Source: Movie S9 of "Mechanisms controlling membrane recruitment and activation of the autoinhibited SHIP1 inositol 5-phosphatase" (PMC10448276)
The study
The authors use single-molecule TIRF microscopy, on artificial supported lipid bilayers and in neutrophil-like cells, to ask how lipids and proteins control SHIP1 at membranes. SHIP1 has an N-terminal SH2 domain, a central phosphatase domain with two flanking proposed lipid-binding domains, and a disordered C-terminal tail.

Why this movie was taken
It belongs to the tests of a tyrosine-phosphorylated peptide (pY-ITIM, from the FcγRIIB receptor) coupled to the bilayer. There are no cells: purified full-length human SHIP1 tagged with mNeonGreen (mNG) is in solution over a glass-supported bilayer of 96% DOPC, 2% PI(3,4,5)P3 and 2% MCC-PE lipid carrying the peptide. The related dwell-time measurement used 20 pM protein. The single greyscale panel shows mNG fluorescence; TIRF excites mainly fluorophores close to the membrane. Frames are 35 ms apart; the printed clock runs from 0.000 to 1.715 s; playback is 10 frames per second. Scale bar 2 µm.

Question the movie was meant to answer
Do individual full-length SHIP1 molecules associate with a membrane carrying this phosphopeptide, and if so, how long do they stay and do they move?

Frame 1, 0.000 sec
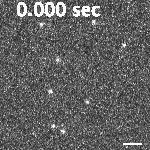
SHIP1 is being offered two possible holds on a fluid membrane: phosphotyrosine peptides that its SH2 domain could grip, and PI(3,4,5)P3, the substrate of its phosphatase domain. In immune cells, the phosphorylated ITIM of FcγRIIB is known to recruit SHIP1, which removes the 5-phosphate from PI(3,4,5)P3 to leave PI(3,4)P2 and so dampens PI3K signalling. Here that encounter is reduced to purified protein, lipid and peptide, with no kinase, receptor or cytoskeleton. The test is whether the SH2 domain within the full-length protein can reach the peptide, and whether a bound molecule then stays and slides along with its lipid-anchored partner.

At this moment, a sparse population of SHIP1 is already on the bilayer: eight clear mNG spots and a fainter ninth are scattered over a field roughly 16 µm wide. A protein free in solution would move micrometres within 35 ms and blur into background, so compact spots imply molecules held at the surface. Their near-diffraction-limited size fits single particles, but cannot tell one SHIP1 from two: in other work on this membrane composition, full-length SHIP1 was partly dimeric even at picomolar concentration (PMC12657763). Nor can one frame tell peptide binding from lipid binding or sticking to a bilayer defect, or reveal dwell time or mobility; the coming frames must show those last two.

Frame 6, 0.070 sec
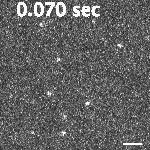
Eight of the nine SHIP1 molecules present at the start are still held at the membrane after 70 ms, two of them only faintly, so these contacts outlast brief collisions. Some also move while bound: the molecule on the far side of the field shifts roughly 0.45 µm, mostly in the first 35 ms, and another left of centre moves about 0.25 µm. Others, such as the one highest on the left, hardly change position. Unequal steps are expected of random diffusion, so a still molecule over two intervals is not yet an immobile one. The movers argue against sticking to fixed defects and fit SHIP1 riding on a fluid lipid or lipid-anchored peptide, though not which.

One of the close pair is gone from its site at 0.070 s, while a dim spot appears about 1.3 µm away. No other bound molecule moves even 0.4 µm in one interval here, so sliding there is very unlikely. One molecule was probably released or bleached as another landed, or the same one let go, crossed through solution and rebound. C2 domains on supported bilayers are known to make such hops (PMC4671060). The fading of another spot near the clock may be only photon noise.

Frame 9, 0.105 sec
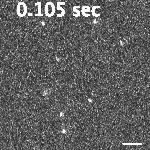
The SHIP1 molecules are diffusing sideways while remaining attached: eight of the sites occupied at 0.070 s have a likely counterpart nearby 35 ms later, including the spot that had just appeared, now bright. The steps range from barely detectable to roughly 0.4 µm, with three of the lower molecules making the longest. Two of those head one way and the third the other, which argues against flow or stage drift and for independent random walks. Taken crudely, such steps imply a few tenths of a µm²/s, plausible for a protein carried by one or a few fluid lipids or a lipid-linked peptide, though one interval gives only an order of magnitude.

That newcomer and the molecule near the clock have both brightened, so dimming alone is a poor sign of unbinding. One mover now looks diffuse, perhaps because it travelled during the exposure. The faint molecule low in the field is gone. It had been at nearly the same place in three successive frames, so it was probably a real, briefly visible SHIP1 rather than noise, lost by release or bleaching. No clear new arrival is visible.

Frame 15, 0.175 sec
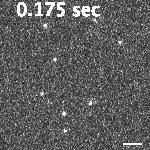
The membrane is keeping its SHIP1: all eight molecules bound at 0.105 s have likely counterparts at 0.140 and 0.175 s, with no convincing loss or arrival. Eight molecules surviving 70 ms makes typical stays of only a few tens of milliseconds unlikely. Bleaching could only make true dwell times longer than they appear.

The bound molecules keep diffusing, with net displacements of roughly 0.1 to 0.4 µm in differing directions. Pooled, that gives about 0.2 to 0.3 µm²/s, in line with the earlier estimate and still compatible with anchorage through fluid lipids or lipid-linked peptide. One molecule near the top of the field barely moves, which could be chance or a slower attachment.

The two most diffuse molecules have become compact again, so their earlier smearing was motion or photon noise rather than the start of release. An SH2 grip on the phosphopeptide is a plausible hold, but separating it from PI(3,4,5)P3 binding needs a peptide-free membrane.

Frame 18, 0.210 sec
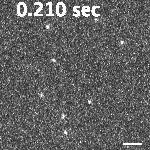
SHIP1 remains held and mobile: all eight molecules followed since 0.105 s still have likely counterparts, with no convincing arrival. That makes about 0.8 molecule-seconds without a clear loss, so for one simple release rate the mean stay is probably at least a few tenths of a second. A briefer-binding subset, perhaps including the uncertain losses earlier, is not excluded.

The molecules step roughly 0.1 to 0.3 µm in differing directions, again giving about 0.2 to 0.3 µm²/s and arguing against drift. Both molecules near the top shift, one by nearly 0.3 µm and the other by about 0.1 µm, close to the localisation uncertainty; neither looks firmly fixed. One of the lower molecules spreads and dims as it moves, probably from motion during exposure or photon noise, and this does not yet indicate release. The steady hold fits SH2–phosphopeptide binding, but PI(3,4,5)P3 could still contribute.

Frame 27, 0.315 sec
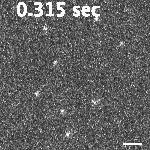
SHIP1 keeps its hold while exploring the membrane: the eight molecules followed since 0.105 s all have likely counterparts at 0.315 s, though the one beside the clock is harder to follow. That roughly doubles the record to 1.7 molecule-seconds without a clear loss, so with a single release rate the mean stay is probably above half a second. No lasting arrival is seen.

Net displacements over 105 ms run from about 0.1 to 0.5 µm in differing directions. Pooled, they give about 0.3 µm²/s. The estimate does not fall over this longer interval, so there is no sign of confinement. The molecule right of the lower centre makes most of its excursion in the first 35 ms and looks split and dimmer at the end, which does not establish release or dissociation of a dimer.

With nominally tens of thousands of peptides per µm², SHIP1 released from one could perhaps rebind another before escaping, making one visible stay several linked contacts. This remains a guess.

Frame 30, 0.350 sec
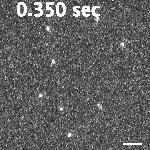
SHIP1 stays bound and takes some of its longer steps so far: all eight molecules followed since 0.105 s have likely counterparts, bringing the record to about 2 molecule-seconds without a clear loss. No convincing arrival is seen.

The molecule that looked split at 0.315 s is a single, still slightly elongated spot about 0.6 µm away, so motion blur or photon noise explains its earlier shape better than a separating dimer. That step is long for 0.3 µm²/s. Its blurred starting position may exaggerate it, but a briefly looser, faster-moving attachment or the replacement of one molecule by another is also possible.

The other seven move about 0.1 to 0.4 µm and, without correction for localisation error, give roughly 0.5 µm²/s. With so few steps, that need not mean SHIP1 has changed how it binds. Most lean the same way, but two near the centre of the field go the opposite way, so uniform drift alone does not explain the movement.

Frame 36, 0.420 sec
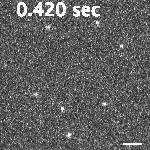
The membrane now shows its first clear loss of SHIP1. The molecule in the upper middle of the field moves about 0.25 µm and dims at 0.385 s, then has no counterpart at 0.420 s. Its SH2 domain or lipid-binding surfaces may have let go, but mNG bleaching or blinking would look the same, and motion blur could hide a dim molecule for one frame.

The other seven have likely counterparts, and no convincing arrival replaces the missing one. One loss in about 2.5 molecule-seconds still puts a single mean visible stay probably above half a second, with a very loose upper limit.

The remaining molecules diffuse 0.1 to 0.5 µm in differing directions, or roughly 0.4 µm²/s uncorrected. One lower molecule barely moves in the first 35 ms, then steps about 0.5 µm. Such unevenness is compatible with random diffusion and need not signal a change in grip.

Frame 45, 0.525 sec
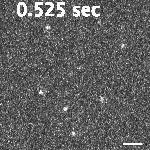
The membrane keeps seven SHIP1 molecules through most of this interval, and six are clearly still bound at 0.525 s. The seventh, near the clock, is bright at 0.490 s but then only faint, about 0.2 µm away; with no later evidence, photon noise, motion or the start of a loss all remain possible. The molecule missing at 0.420 s has no convincing counterpart in the next three frames, so one-frame blur becomes an unlikely explanation; release, mNG bleaching or a longer blink remain. No convincing arrival is seen. One clear loss in about 3.2 molecule-seconds puts a single mean visible stay probably above 0.7 s.

The four lower molecules wander 0.3 to 0.6 µm, three one way and one partly opposite, while the three upper ones end within about 0.25 µm of where they began. Pooled, this is 0.3 to 0.4 µm²/s uncorrected. Taken over the record so far, the difference between molecules is larger than chance should give: the upper ones average about 0.2 µm²/s or less, the left and right lower ones more than 0.5. The lowest is as slow as the upper ones, so the part of the membrane does not decide it. The slower molecules may hold more lipid or peptide contacts or be dimers, but neither is visible.

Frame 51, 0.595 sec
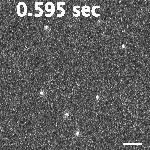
SHIP1 is still held on the membrane and mobile: six molecules are clearly bound throughout, with no convincing arrival. The seventh, near the clock, stays faint at almost the same place for three frames running, so a dim but bound molecule is now likelier than photon noise or complete release. The record reaches about 3.7 molecule-seconds with one clear loss, and the mean visible stay probably remains above 0.7 s.

Three of the lower molecules travel about 0.4 to 0.6 µm in three different directions, which again excludes common drift. The fourth moves under 0.2 µm in this interval, so slow movement is not confined to the upper field. The two bright upper molecules again shift only about 0.15 µm or less. Over the whole record these upper molecules diffuse at about 0.2 µm²/s, against 0.5 to 0.7 for the left and right lower ones, a contrast too large for chance alone. For other peripheral proteins on bilayers, each extra tightly bound lipid adds drag, so the slower molecules may hold PI(3,4,5)P3 as well as peptide, or several anchors. Dimers would also be slower. Which applies is a guess.

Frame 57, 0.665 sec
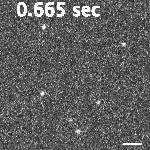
SHIP1 is now probably down to six molecules held on this membrane. The faint seventh, near the clock, has no convincing counterpart at 0.630 or 0.665 s. It was already dim, so the loss could be release, mNG bleaching or a dark spell, and its timing is uncertain. With no clear arrival, about 4.1 molecule-seconds and two losses put a single mean visible stay probably above 0.6 s.

The molecule low in the centre is bright at 0.630 s, then weak as it completes a net 0.7 µm excursion; fast motion, photon noise or the start of a loss could explain this. Another travels about 0.5 µm, smeared in the middle frame but compact again afterwards, so it stayed bound.

The two upper molecules shift 0.2 to 0.3 µm, one partly reversing a 0.3 µm step, so slower does not mean fixed. Pooled, the six give roughly 0.6 µm²/s uncorrected, dominated by the two longest movers. Since the start, the two upper molecules and the lowest have averaged about 0.2 µm²/s, the left and low central ones about 0.5 and the right lower one about 0.7. One common diffusion rate does not account for that spread, so individual SHIP1 molecules probably differ in how they are anchored.

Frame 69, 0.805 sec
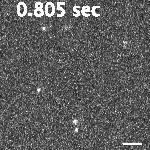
The membrane loses another SHIP1 molecule. The one right of the lower centre steps about 0.7 µm and smears at 0.735 s, then has no convincing counterpart for two frames. The long step could mean its grip was loosening, but random diffusion allows it, and mNG bleaching or blinking could mimic release. By contrast, the low central molecule, weak at 0.665 s, is bright again at 0.700 s, so that dimming was not the start of a loss.

Five molecules remain throughout, although the one on the far right is dim at the end. Three losses in about 4.9 molecule-seconds put the mean visible stay at perhaps 1 to 2 s, and still probably above 0.6 s. A diffuse patch in the upper field could be an arrival, but one frame cannot establish it.

The five survivors move 0.15 to 0.5 µm net, roughly 0.2 µm²/s. Both upper molecules are again slow, leaving different anchorage possible but unproven. The two lowest molecules approach to about 0.8 µm yet stay separate, with no sign of association.

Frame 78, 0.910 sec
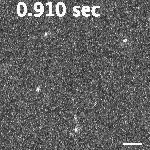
All five remaining SHIP1 molecules keep their hold on the membrane, but one is fading: the upper of the low central pair dims at 0.875 s and is only faint at 0.910 s. That could be photon noise, motion or the start of release or bleaching. The far-right molecule regains brightness, so its earlier dimming was not a loss.

The diffuse upper patch seen at 0.805 s has faint possible counterparts 0.6 to 0.9 µm further on at both 0.840 and 0.875 s, and is all but gone at 0.910 s. It may have been a weakly held SHIP1 that skated quickly over the membrane for about 0.1 s and left, though it is too dim and blurred to be sure. It is not a lasting arrival.

The record reaches about 5.4 molecule-seconds with three losses, putting the mean visible stay probably above 0.7 s. Losses without lasting replacement hint that bleaching may contribute, but chance could explain so few events.

The pooled mobility stays near 0.3 µm²/s. The upper-left molecule makes the longest excursion, about 0.65 µm, while the lowest barely moves. One long excursion does not make the upper-left molecule fast: over its whole record it still diffuses at about 0.2 µm²/s. The low pair separates to about 1.25 µm, without sign of association.

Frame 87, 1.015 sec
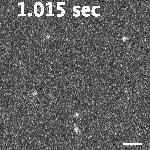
All five SHIP1 molecules stay on the membrane, and the one that seemed to be fading has not let go: the upper of the low central pair is faint at 0.945 s, then bright and compact at 0.980 and 1.015 s, so its dimming was photon noise or motion. With about 5.9 molecule-seconds and three losses, the mean visible stay remains around 2 s and probably above 0.7 s.

No convincing arrival has appeared since 0.105 s. At steady state, binding should balance true release, so the shortage strengthens the hint that some losses are mNG bleaching, though few events are expected in so small a field.

The molecules diffuse at about 0.25 µm²/s, uncorrected. The left one travels 0.5 µm, while the lowest makes small steps but ends where it began. It wandered freely earlier, so this may be a transient extra contact or simply chance. The low pair drifts about 1.5 µm apart, so nothing suggests association.

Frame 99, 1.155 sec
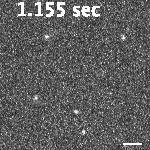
SHIP1 holds on: all five molecules stay bound through 1.155 s, with no convincing arrival. That brings about 6.6 molecule-seconds with three losses, so the mean visible stay remains about 2 s and probably exceeds 0.8 s.

The lowest molecule, whose small steps suggested a possible extra contact, now travels about 0.8 µm. Any added hold was therefore short-lived, or its slowness was chance. Its steps all run roughly the same way, but the others do not share them and this membrane has no motor or cytoskeleton, so a lucky run of diffusion is likelier than transport.

The far-right molecule shows the reverse case: it jumps about 0.5 µm at first, then wanders back to within 0.2 µm of its start. Such a return need not mean tethering. Pooled, the steps give 0.4 to 0.5 µm²/s uncorrected, still compatible with a fluid lipid or peptide anchor. The low pair ends about 2.3 µm apart, so the two molecules move independently.

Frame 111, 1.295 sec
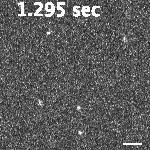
All five SHIP1 molecules stay bound, and the membrane takes on no convincing newcomer. That makes about 7.3 molecule-seconds with three losses, so the mean visible stay remains between 2 and 3 s and probably exceeds 0.9 s.

The left molecule shows the loosest behaviour: it dims at 1.260 s, then reappears broad and about 0.65 µm away at 1.295 s. Motion within the exposure explains both, though a briefly weaker grip or replacement by another molecule cannot be excluded. The lowest molecule has calmed again, hardly moving until one 0.25 µm step, so its mobility appears to fluctuate with time, as chance alone could produce.

Pooled mobility is about 0.4 µm²/s, uncorrected. A molecule diffusing like this would sweep one to two micrometres during a 2 s stay. In a cell, such a mobile hold could let peptide-recruited SHIP1 search nearby membrane for PI(3,4,5)P3, but catalysis is not visible here.

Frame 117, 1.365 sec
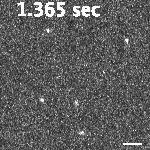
All five SHIP1 molecules keep their hold, and the left one shows that its loose look was not a release. Still diffuse at 1.330 s, it is compact and bright again at 1.365 s, about 0.2 µm further on, so movement within the exposure or photon noise fits better than a failing grip.

The upper of the low central pair is now the fastest, covering about 0.55 µm and spreading as it goes, while the lowest shifts under 0.2 µm. Pooled mobility is 0.3 to 0.4 µm²/s uncorrected, unchanged.

These five have likely been visible for about 1.25 s each, the last 3 molecule-seconds without a loss after three losses in the first 4.7. A single release rate would give such a gap often enough, but two kinds of stay are also plausible. In other work on this membrane composition, full-length SHIP1 showed stays of about 0.3 and 1.8 s in roughly equal numbers, and particles seen to be dimers stayed about 2 s (PMC12657763). The survivors here could therefore be enriched in long-staying dimers, whose two SH2 domains could grip two peptides, though nothing in this movie counts subunits. No arrival persists, and the mean visible stay remains 2 to 3 s, probably above 1 s.

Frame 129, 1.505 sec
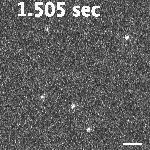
All five SHIP1 molecules remain on the membrane, again without a convincing arrival. About 8.4 molecule-seconds with three losses puts the mean visible stay near 3 s, loosely, and probably above 1 s.

The survivors differ sharply in mobility. The lowest molecule covers about 0.8 µm and its upper partner 0.5 µm, heading opposite ways, while the upper-left molecule makes four short steps and ends within about 0.15 µm of its start. It dims in the last frame while hardly moving, so motion blur is an unlikely cause; photon noise or the start of a loss remains possible. Because this molecule travelled 0.65 µm earlier, its slow spell cannot be permanent fixation. A temporary extra hold on peptide or PI(3,4,5)P3, or friction at a bilayer defect, could explain it, though among so many steps chance may suffice.

Pooled mobility is about 0.4 µm²/s over either 35 or 140 ms, so SHIP1 as a group shows no confinement.

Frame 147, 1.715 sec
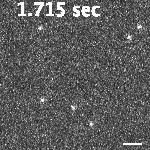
The membrane takes on a new, firmly held SHIP1 molecule. At 1.680 s a compact spot appears about 1.8 µm from the far-right resident and is still there at 1.715 s, having moved only 0.1 to 0.2 µm. Nothing lay there at 1.645 s and the field edge is over 1 µm away, so landing from solution is likelier than sliding in, though recovery of dark mNG is possible. With the spot that appeared at 0.070 s, that makes two lasting arrivals against five losses over the whole movie, two of the losses in the first 105 ms. That imbalance is too small to demand bleaching or to exclude it.

All five earlier molecules stay bound. The upper-left one, dim at 1.505 s, recovers; after little net movement it travels about 0.65 µm in the last 105 ms, but steady diffusion gives such quiet spells often enough that no extra hold is needed. Pooled mobility remains 0.3 to 0.4 µm²/s.

The lasting difference lies between molecules. Over the whole movie the upper-left, far-right and lowest molecules average about 0.2 µm²/s and the left and low central ones 0.5 to 0.6, more than chance allows, so SHIP1 probably rides the membrane on more than one kind of anchorage.

Overall, single SHIP1 particles associate and slide freely: since 0.105 s about 9.5 molecule-seconds with three losses put the mean visible stay near 3 s, or near 2 s with the two early losses, probably above 1 s. That fits SH2–phosphopeptide anchoring, but PI(3,4,5)P3's share needs controls without peptide or without PI(3,4,5)P3.

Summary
SHIP1 comes from solution onto a fluid bilayer that offers two possible holds: phosphotyrosine peptide for its SH2 domain and PI(3,4,5)P3 for its phosphatase region. Each bound particle then diffuses in the membrane plane. Eight clear ones and a fainter ninth are already bound at 0.000 s. By 0.070 s one has left its site as another appears 1.3 µm away, and the faint one is gone at 0.105 s. Eight can be followed from then to 0.385 s. One is gone at 0.420 s, a fading second by about 0.630 s and a third by 0.770 s. Each loss could be release, mNG bleaching or a long dark spell. The other five, including the arrival at 0.070 s, stay to the end at 1.715 s. A new arrival appears at 1.680 s, and a faint, blurred visitor may have touched down from 0.805 to 0.875 s.

The bound particles step independently, at roughly 0.35 to 0.45 µm²/s pooled, and show no common drift or confinement. Individuals differ, from about 0.15 to 0.8 µm²/s. This fits a hold on fluid lipid or lipid-linked peptide. Which hold dominates, and whether PI(3,4,5)P3 is being dephosphorylated, cannot be seen.

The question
The movie answers partly. SHIP1 very probably does associate with this membrane as individual particles: compact spots persist from the start, and some land during the movie. They clearly move, as 0.315, 0.595, 1.155 and 1.715 s show. Five stay visible for at least about 1.6 s. Five losses in about 10.4 molecule-seconds suggest a mean visible stay near 2 s, probably above 1 s; leaving out the two early losses gives about 3 s. This average favours long stays, because most particles were already bound when filming began. Published work with the same membrane composition found stays of about 0.3 and 1.8 s in similar numbers, and an mNG bleaching time of 2.7 s for immobilised SHIP1 core (PMC12657763), so bleaching may limit these values if illumination was similar.

A companion movie gives a partial control. The central lipid-binding and phosphatase core alone, on a membrane with PI(3,4,5)P3 and phosphatidylserine but no peptide, stays visible for only about 0.05 s on average, with none of roughly 150 tracks reaching 0.5 s, and moves several times faster. Lipid binding by that core is therefore too brief to explain the stays here, which favours an SH2–peptide hold. Protein and membrane both differ, so full-length SHIP1 on membranes lacking peptide or PI(3,4,5)P3 is still needed. The movie's own legend lists the protein as residues 1-118, roughly the SH2 region. This may be a misprint, but should be checked before crediting the full-length protein.

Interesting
First, the particles differ lastingly in mobility. The upper-left, far-right and lowest ones diffuse at about 0.2 µm²/s throughout the movie, the left and low central ones at 0.5 to 0.6, and the one lost by 0.770 s at about 0.8. This exceeds chance, and since the slow lowest one passes within a micrometre of the fast low central one, local membrane is an unlikely cause. Slow ones might be dimers or hold extra PI(3,4,5)P3 or peptide; that is a guess. Mobility sorted by brightness, and mutants of the SH2, dimerization or lipid-binding regions, would test it. By contrast, the quiet spells of the upper-left particle need no explanation beyond chance.

Second, with nominally tens of thousands of peptides per µm², a visible stay might contain several bindings as SHIP1 hops between peptides. The 1.3 µm exchange at 0.070 s could be one such hop through solution, or an unrelated loss and landing. This is speculation. Soluble phosphopeptide competitor or lower peptide density should shorten stays if it is right, with bleaching measured separately.

Third, a spot need not be a monomer. Full-length SHIP1 on this membrane composition was estimated to be about half dimers at picomolar concentration, with dimers staying longest (PMC12657763). Two particles here come within 0.8 to 0.9 µm at 0.805 s, then separate to about 2.3 µm by 1.155 s, and none convincingly merge or split. That shows independent particles but says nothing about dimers formed beforehand. Step-bleaching or two-colour labelling would show which of the five survivors carry two SHIP1s.

